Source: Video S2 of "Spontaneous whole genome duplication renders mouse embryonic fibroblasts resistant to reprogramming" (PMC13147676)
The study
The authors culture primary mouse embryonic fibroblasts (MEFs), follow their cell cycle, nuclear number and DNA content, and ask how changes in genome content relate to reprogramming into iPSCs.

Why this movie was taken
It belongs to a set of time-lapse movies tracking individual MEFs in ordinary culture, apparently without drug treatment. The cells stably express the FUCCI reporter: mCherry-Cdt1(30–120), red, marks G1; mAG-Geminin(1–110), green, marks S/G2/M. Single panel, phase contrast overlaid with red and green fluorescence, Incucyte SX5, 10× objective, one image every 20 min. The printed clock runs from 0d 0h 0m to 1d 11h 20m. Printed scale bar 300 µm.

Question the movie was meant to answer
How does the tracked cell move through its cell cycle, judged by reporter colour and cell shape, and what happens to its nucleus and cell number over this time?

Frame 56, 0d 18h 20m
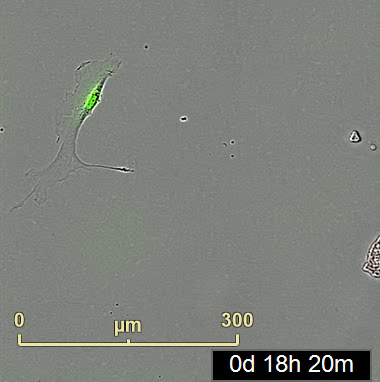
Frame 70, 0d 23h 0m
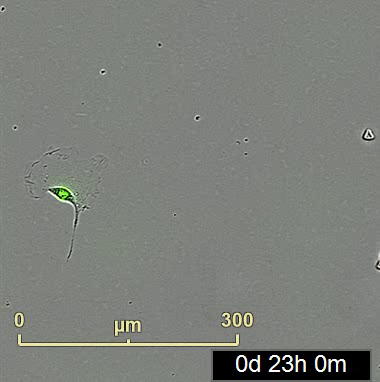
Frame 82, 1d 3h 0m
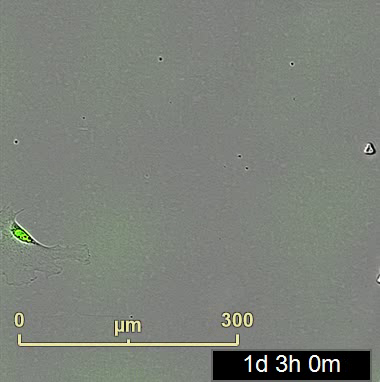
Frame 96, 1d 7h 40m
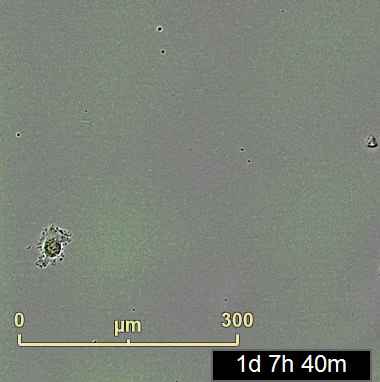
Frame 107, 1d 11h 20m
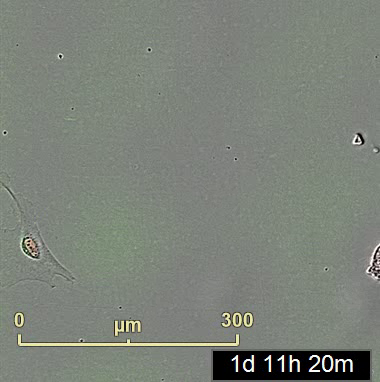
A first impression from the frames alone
A fibroblast in ordinary culture enters mitosis as one cell and leaves it as one cell, apparently with a single nucleus. Seen: the spread cell at 1d 4h is a refractile sphere by 1d 4h 40m. mAG-Geminin fills most of its body until 1d 7h and is near background by 1d 7h 20m. One cell re-spreads, no second daughter appears, and mCherry-Cdt1 rises in what becomes one oval nucleus. Known: Geminin loss followed by Cdt1 accumulation marks mitotic exit into G1, so exit without division should double the genome if replication was complete. Inference: this is spontaneous whole-genome doubling with no apparent drug treatment, by a route that seems to leave one nucleus rather than the two expected from simple cytokinesis failure. A mononucleate product would be missed by counting binucleate cells. Overlapping nuclei are not excluded.

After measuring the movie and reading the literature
One fibroblast slips out of mitosis without dividing
One mouse fibroblast rounds up as if for division, stays round for about two and a half to three hours, then spreads again as one cell with apparently one nucleus, which the source paper already prints as its example of mitotic slippage.

What cannot be tested comes first: chromosomes are unlabelled, one image every 20 minutes can hide an anaphase, and the DNA content of this cell was not measured. Slippage and genome doubling are therefore inferred, for one cell.

What is seen is clear. A lone fibroblast retracts at frame 86 and is a green refractile sphere in all eight frames 87-94. At frame 95 it is still round but almost dark, and from 96 it re-spreads as one cell. Green falls about sixfold in one interval (fixed-disc check). Red then rises in what looks like one nucleus. No second daughter or detached sphere appears.

The strongest support for an abnormal mitosis is timing. In seven of seven other mitoses that could be followed, two or more of them cytokinesis failures and four ordinary divisions, the rounded green stage lasted one sampled frame (S1, S9, S10). Here it lasted eight. Those cells come from other movies, and the four divisions from the probable p38-inhibitor movie, so this is a comparison and not a matched control. The endoreplicating cell of S3 changes colour while flat in the frames viewed.

The nucleus count rests on the eye. Enlarged crops show two outlines in eight of eight frames of the S1 cytokinesis-failure cell and one in seven of seven frames of this cell from 98. Two numerical tests came out uninformative: solidity overlaps, and the red-profile dip recognises the known binucleate cell in only three of nine frames. Nuclear area does not visibly double either, 181-210 px before and 166-195 px after, though cell-cycle stage differs. Late segregation followed by enclosure in a single nucleus remains possible, so I put slippage at about 80%.

None of this is new. Figure 1E prints this very cell in its MS row, with the sphere at 1d 7h 0m, the crescent at 1d 8h 0m and the single nucleus at 1d 11h 0m. The text and Figure 1F give slippage as under 10% of doubling events in 150 cells. The nearest other paper opened, PMC13672370, states that slippage leaves one nucleus and cytokinesis failure two, with exceptions. The reader's point that binucleate counts would miss such cells follows from the authors' own categories. What is left is an arrest length and an abrupt Geminin loss from one cell. Their cause is untested, and I make no claim about other cells. The observation is confirmed, the interpretation is reasonable but not proven by the movie, and novelty is essentially nil.

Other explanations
1) Late segregation after a long arrest, failed cytokinesis, and both sets enclosed in one nucleus: not excluded; PMC13672370 reports that cytokinesis failure yields a small share of mononucleate cells. No bilobed outline after frame 98. About 13%. 2) Two overlapping nuclei: 0 of 7 crops show two outlines through about 3 h of turning, but the numerical tests cannot exclude it. About 4%. 3) Lost second daughter: no detached sphere, and the cell body is inside the field at 87-98. About 1%. 4) Rounding from stress rather than mitosis: Geminin loss followed by Cdt1 rise argues against; nuclear envelope breakdown is not visible. About 2%. Phototoxicity as a cause of the arrest cannot be tested; the paper says none was observed.

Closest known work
PMC13147676 (source, opened): the same cell, labelled mitotic slippage. Left as new: only the measured arrest length and abrupt Geminin loss in one cell. PMC13672370 (EMBO J 2026, opened at matching passages): states that slippage and endoreplication give one polyploid nucleus and cytokinesis failure gives two, with some mononucleate exceptions; same principle, but different cells (RPE-1, BJ, HCT116), and slippage nuclei there are deformed, whereas this one is a fairly smooth oval at low resolution. PMC2834648 (abstract only): drug-induced arrest then slippage in non-cancer cells. PMC6274067 (abstract only): review of tetraploidy after slippage under microtubule poisons.

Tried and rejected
Automatic detector of round haloed cells: found nothing, even the obvious sphere, so unused. Solidity and red-profile dip: both fail to recognise the known binucleate S1 cell reliably, so neither counts for one nucleus. Ploidy from nuclear area: 181-210 px at frames 1-4 against 166-195 px at 104-108, so no visible doubling of area; this does not support tetraploidy, but the G1 stages and red brightness differ so it does not refute it either.

